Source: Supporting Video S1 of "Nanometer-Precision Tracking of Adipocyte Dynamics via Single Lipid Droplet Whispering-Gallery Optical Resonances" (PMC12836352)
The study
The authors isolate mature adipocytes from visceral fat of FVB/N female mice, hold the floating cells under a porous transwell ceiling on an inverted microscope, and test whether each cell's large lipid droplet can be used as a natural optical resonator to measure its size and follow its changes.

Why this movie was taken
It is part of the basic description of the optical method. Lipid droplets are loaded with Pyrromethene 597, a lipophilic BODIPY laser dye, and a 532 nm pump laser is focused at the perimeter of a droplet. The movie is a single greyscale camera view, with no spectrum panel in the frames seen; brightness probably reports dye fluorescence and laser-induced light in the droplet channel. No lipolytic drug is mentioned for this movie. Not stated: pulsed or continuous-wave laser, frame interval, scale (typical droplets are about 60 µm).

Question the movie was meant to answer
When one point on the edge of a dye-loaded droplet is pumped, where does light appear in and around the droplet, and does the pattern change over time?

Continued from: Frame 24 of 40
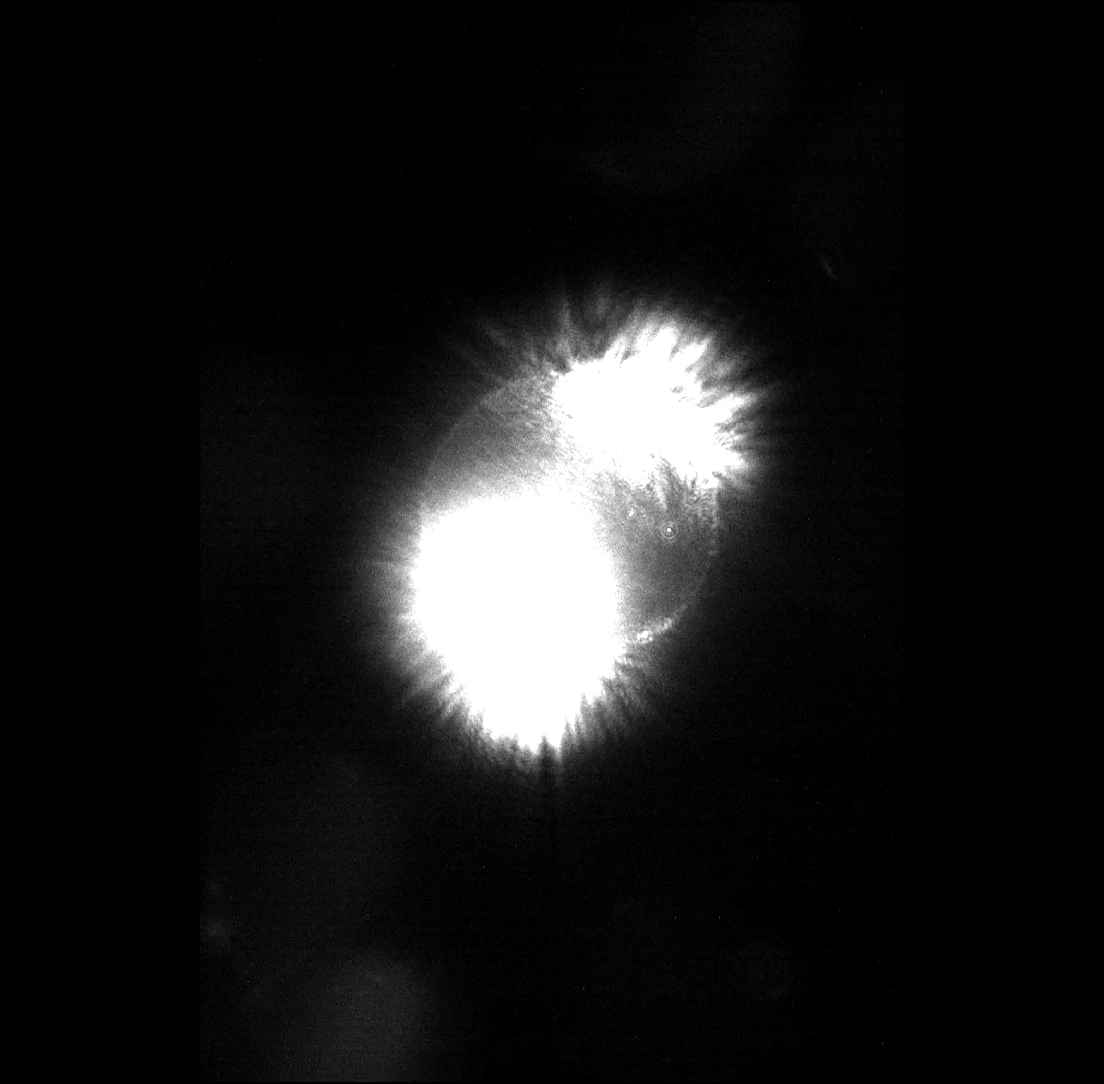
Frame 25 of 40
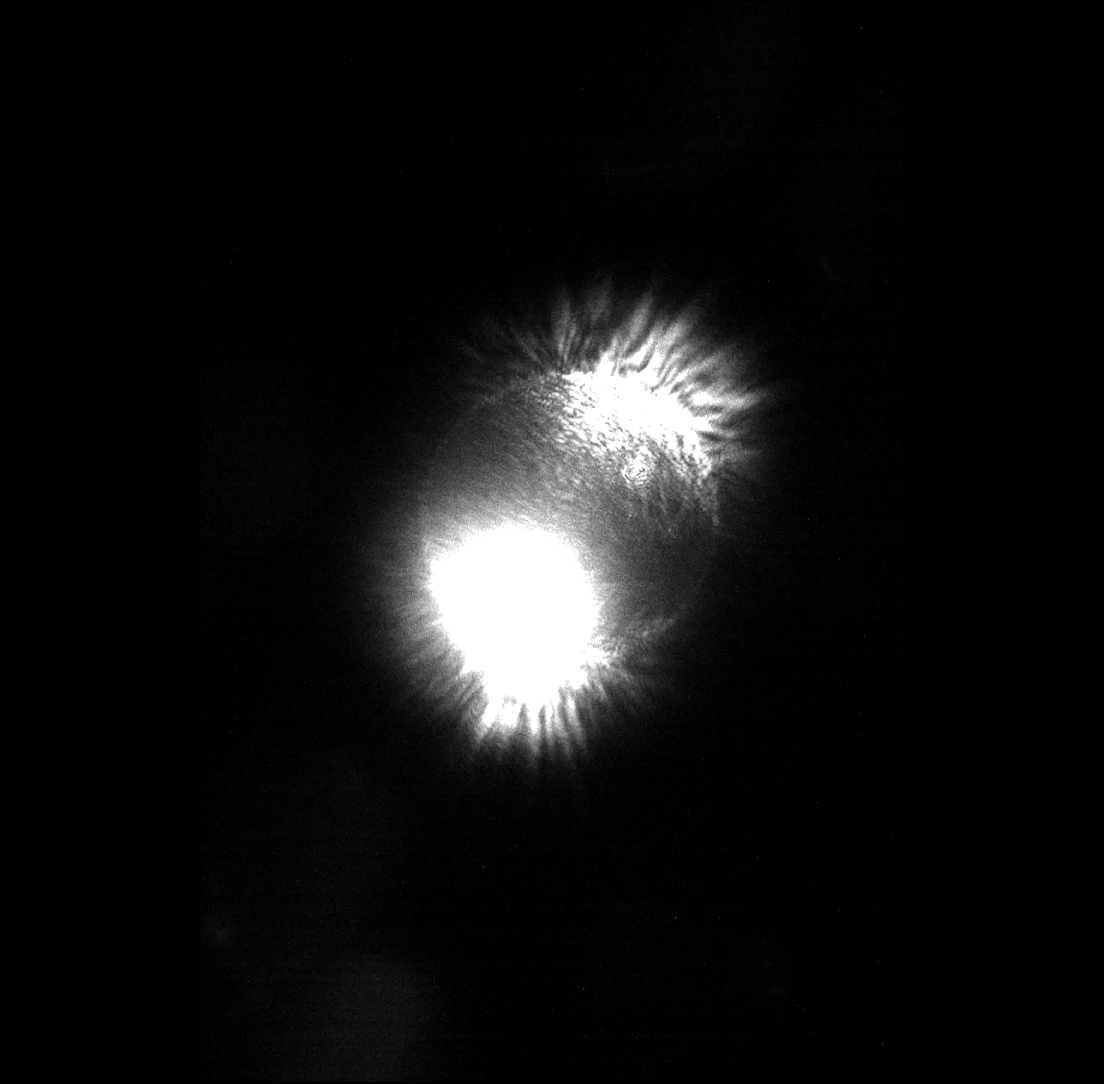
The adipocyte's fat store is again unchanged in size and outline as the brightness of the whole field halves to its usual level. The pumped lipid, the far rim, the haze through the core and the out-of-focus neighbours all drop together, and the streaks regain their contrast. A single over-long exposure at frame 24 would leave exactly this return, so neither step needs a change in the lipid or its dye.

Beneath that, the fine light pattern is redrawn as usual. In the cytoplasmic shell beside the pump, the compact scatterer fades to a diffuse patch while light strengthens closer to the pump, probably the same inclusions or organelles lit differently. One ringed speck nearly vanishes as another emerges beside the far exit, each at its old place.

The far grains keep their slant across the light's path. The lipid–cytoplasm outline is dimmer in absolute terms but stands out from its immediate surroundings much as before, so the brighter frame had simply made the same weak edge easier to see. Circulating modes remain unproven.

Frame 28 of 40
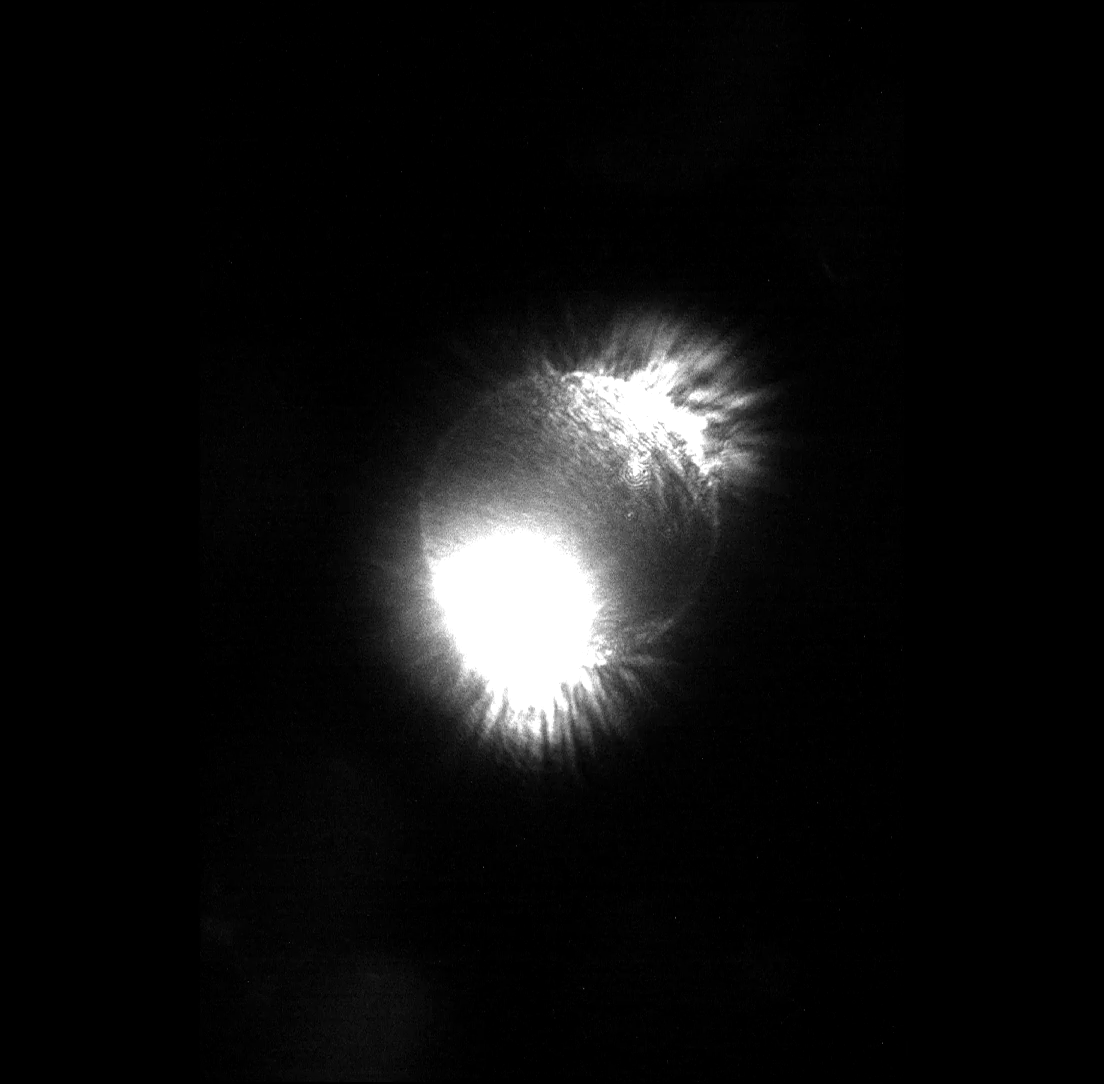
The adipocyte's fat store stays intact, with the droplet's size and roundness unchanged, but its far side now passes on less light. The drop comes late: the far exit remains broad through frame 27, then narrows toward the rim by frame 28 as streaks fade from one flank. The glow beside the pumped lipid and that of neighbouring material also slip by roughly a tenth or a little more, so somewhat weaker excitation contributes. The larger and lopsided loss at the far side suggests that light is also being redirected on its way through the lipid or shell.

In the cytoplasmic shell, the compact scatterer beside the pump returns at its earlier place at frames 26 and 27, then softens to a diffuse patch again, as expected of a persistent inclusion or organelle cluster in a shifting light field.

The lipid–cytoplasm boundary between the far exit and that scatterer is traceable as a thin arc, about as distinct as in earlier frames although the far exit is dimmer. The arc therefore does not depend closely on that exit. Scattered fluorescence could outline it, and the ring does not close evenly.

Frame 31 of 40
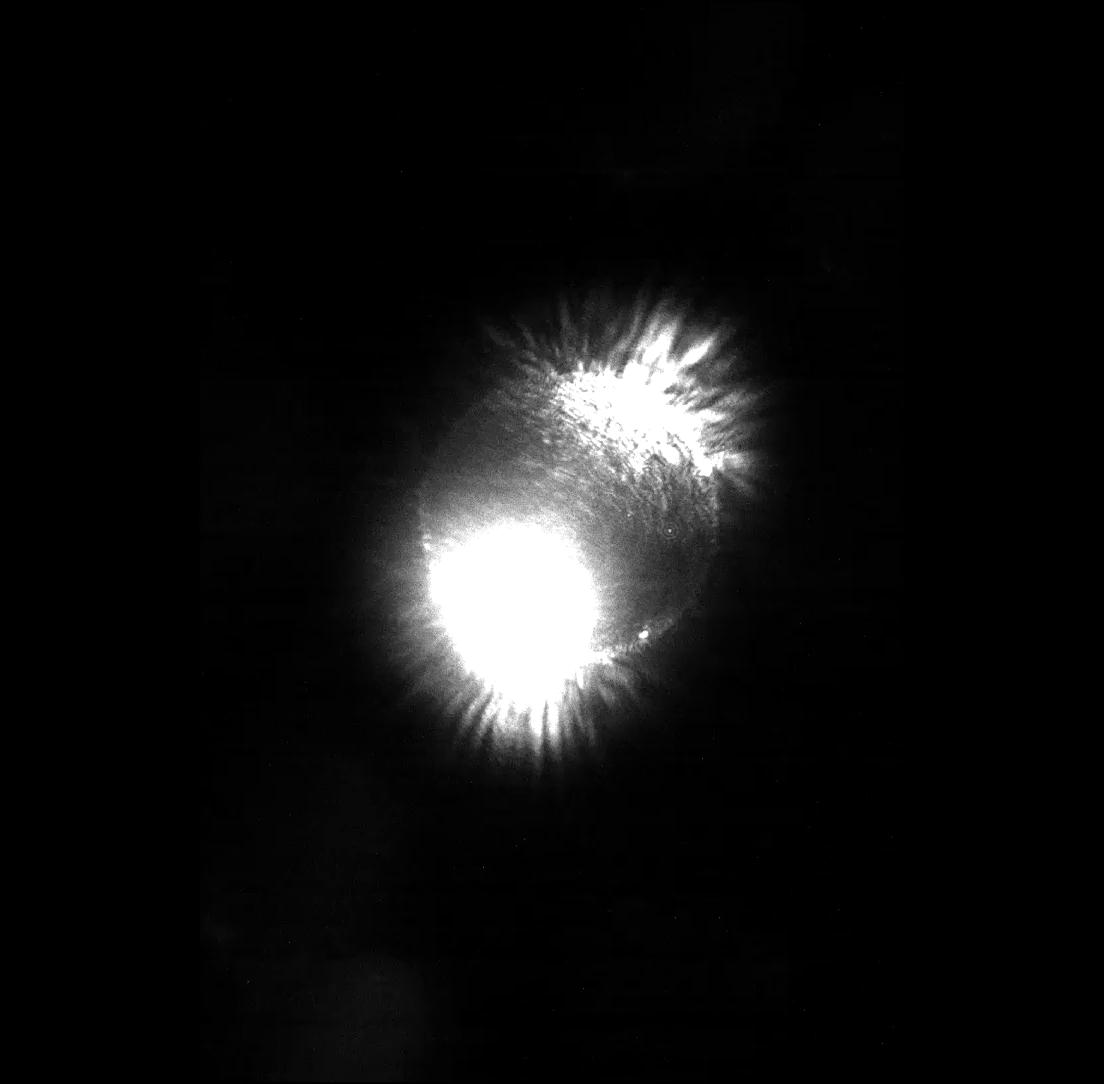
The adipocyte's triglyceride store keeps its size and round outline, while more light reaches its far side. The streaks missing from one flank at frame 28 return, and by frame 31 the far exit is broad, with grains reaching deeper into the lipid and a saturated area about two-thirds larger. The glow beside the pumped lipid and that of neighbouring material rise only by about a tenth. Stronger excitation probably contributes, but most of the far-side gain looks like a shift in light paths, and frame 28's lopsided loss was temporary.

In the cytoplasmic shell, a diffuse band persists through frame 30, then the compact scatterer flares abruptly at its familiar place. Small bright points also stand out on the rim on the other side of the pump. Inclusions or organelles in both stretches of shell are probably catching light that spreads along or near the interface in both directions. Circulating modes could supply it, but so could ordinary scatter, and the rim between remains faint, so resonance is still unproven.

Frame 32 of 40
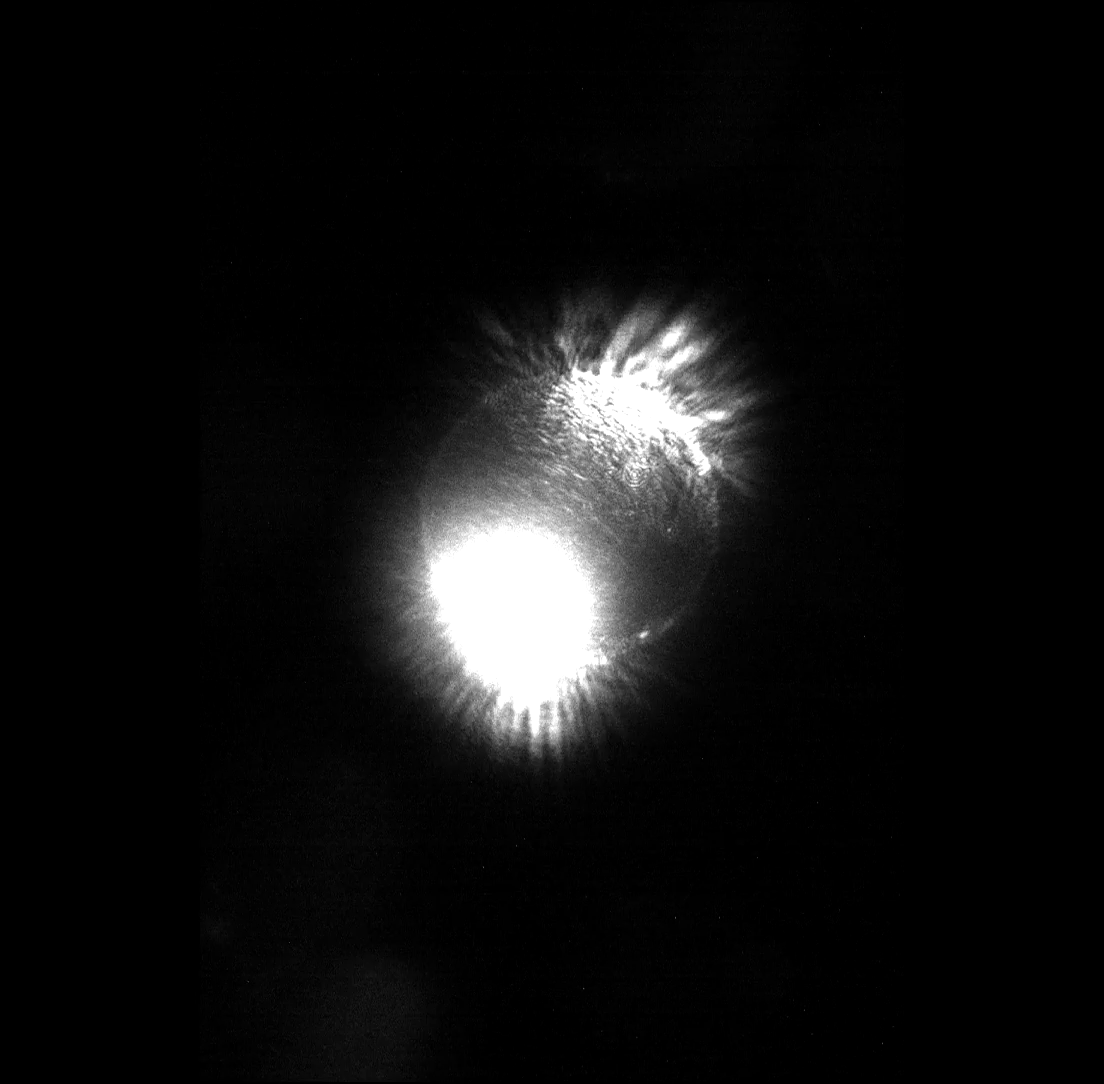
The adipocyte's triglyceride store keeps its size and round outline, while light withdraws from the cytoplasmic shell on both sides of the pump. The compact scatterer dims at its familiar place and the bright points on the opposite flank nearly vanish, leaving a smooth, faint stretch of lipid–cytoplasm boundary. The pumped lipid looks almost unchanged, though saturation could hide a small drop. Frame 31's spread in both directions was therefore a brief flicker, and it carries little weight as a sign of light circulating along the interface. The inclusions or organelles probably stayed put and simply caught less light.

The far exit tightens modestly toward the rim, and its grains keep their slant across the light's path, extending well into the lipid. One set of rings reappears there as a neighbouring speck loses its own, each in place, as small particles or inclusions would in a shifting interference pattern. This remains within earlier fluctuations, and resonance is still unproven.

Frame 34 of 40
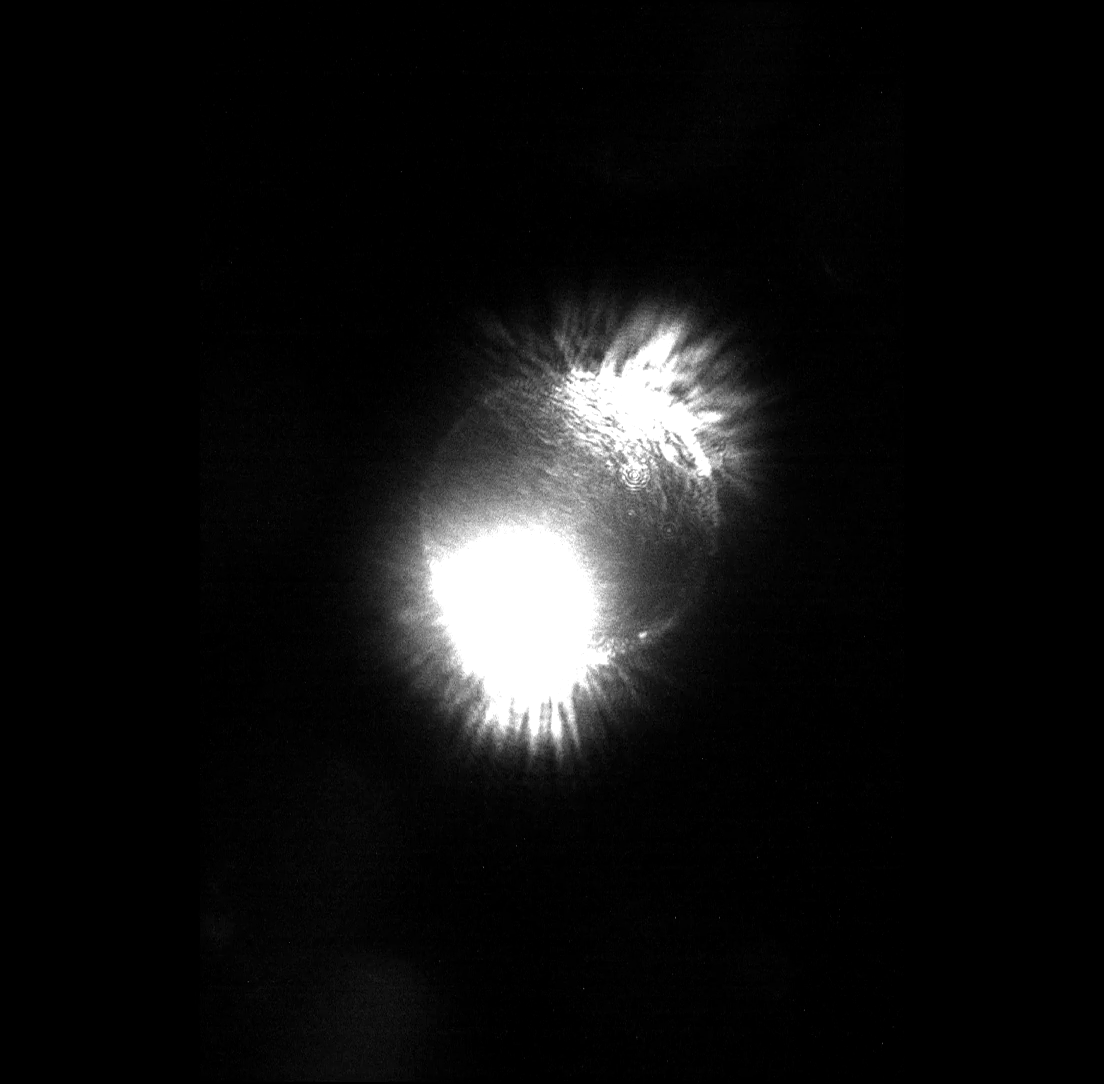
The adipocyte's triglyceride store keeps its size and round outline, while light is briefly shared out differently between two stretches of its shell. At frame 33 the far exit tightens against the rim as the compact scatterer in the cytoplasm beside the pump brightens and lengthens. By frame 34 the far exit has broadened again and the scatterer has shrunk to a small point at the same place. The pumped lipid changes much less, so redirected light fits better than a simple power change, although saturation could hide one. At frames 31 and 32 the two sites rose and fell together, so they are not consistently linked, and inclusions near the pump are probably lit by a partly separate route.

The rings beside the far exit sharpen in place, as those of a particle or inclusion would in a shifting light field. The striped stretch of lipid–cytoplasm boundary beyond the far exit persists but still fades before closing a circuit, so resonance remains unproven.

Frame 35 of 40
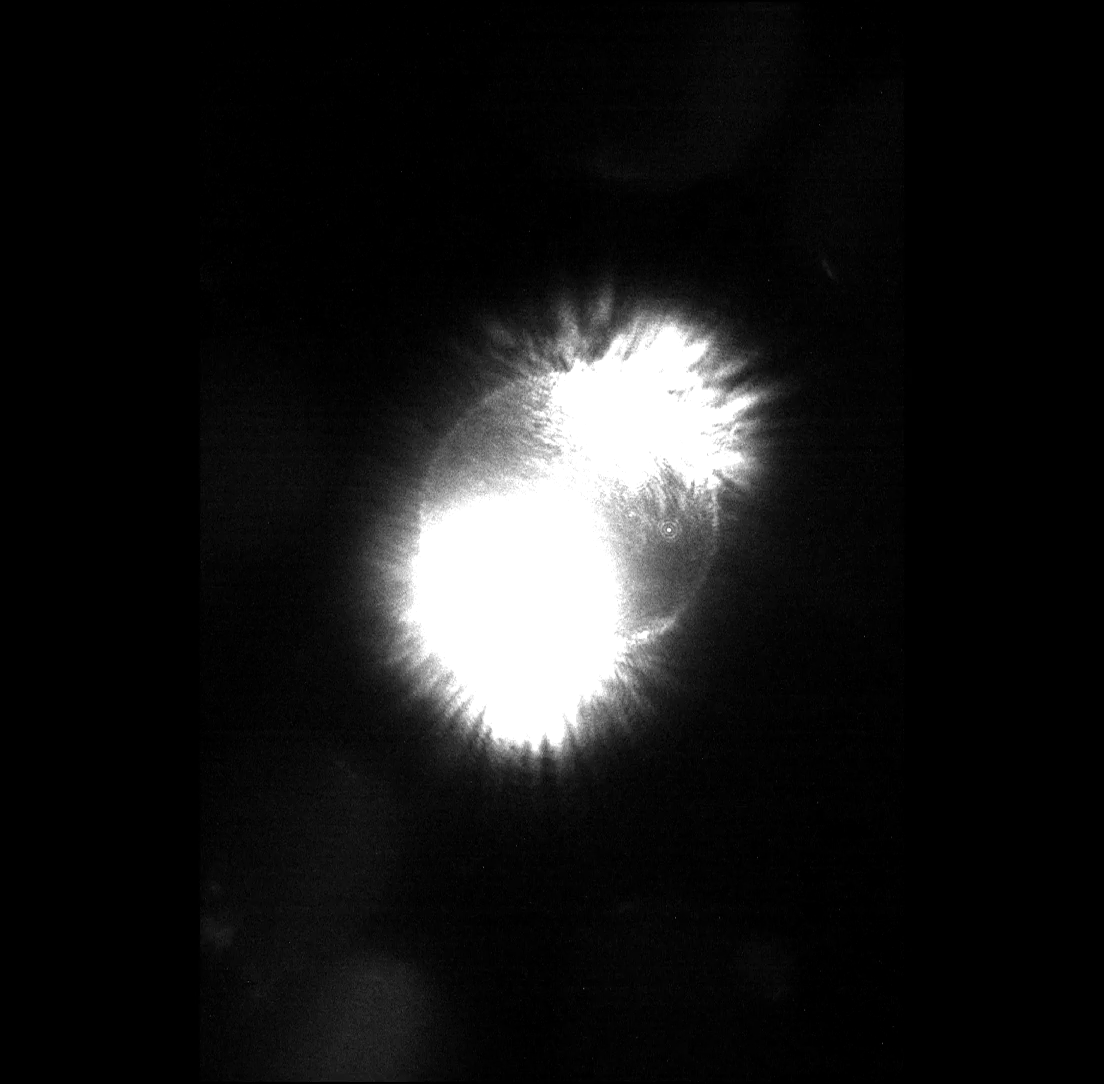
The adipocyte's triglyceride store keeps its size and round outline while the whole field doubles in brightness for a third time. The pumped lipid, the far rim, the haze through the core and the out-of-focus neighbouring material, probably other adipocytes, all rise together by a little over two, as at frames 3 and 24. The streaks again lose about a fifth of their contrast. Three brightenings of nearly the same size, each with a smoother pattern, fit occasional frames exposed for about twice as long better than an unsteady pump, whose jumps should vary and should not blur the streaks. Better evidence on the dye comes from the ordinary frames: the glow beside the pumped lipid has not declined overall since the start, so the dye shows no net bleaching, perhaps because the large lipid volume resupplies fresh molecules.

In the cytoplasmic shell beside the pump, the small scatterer becomes a streak along the rim, probably the same inclusions or organelles recorded over a changing light field. One ringed speck brightens in place while its neighbour is lost in glare.

More of the lipid–cytoplasm boundary is outlined, but faintly and unevenly, so resonance remains unproven.

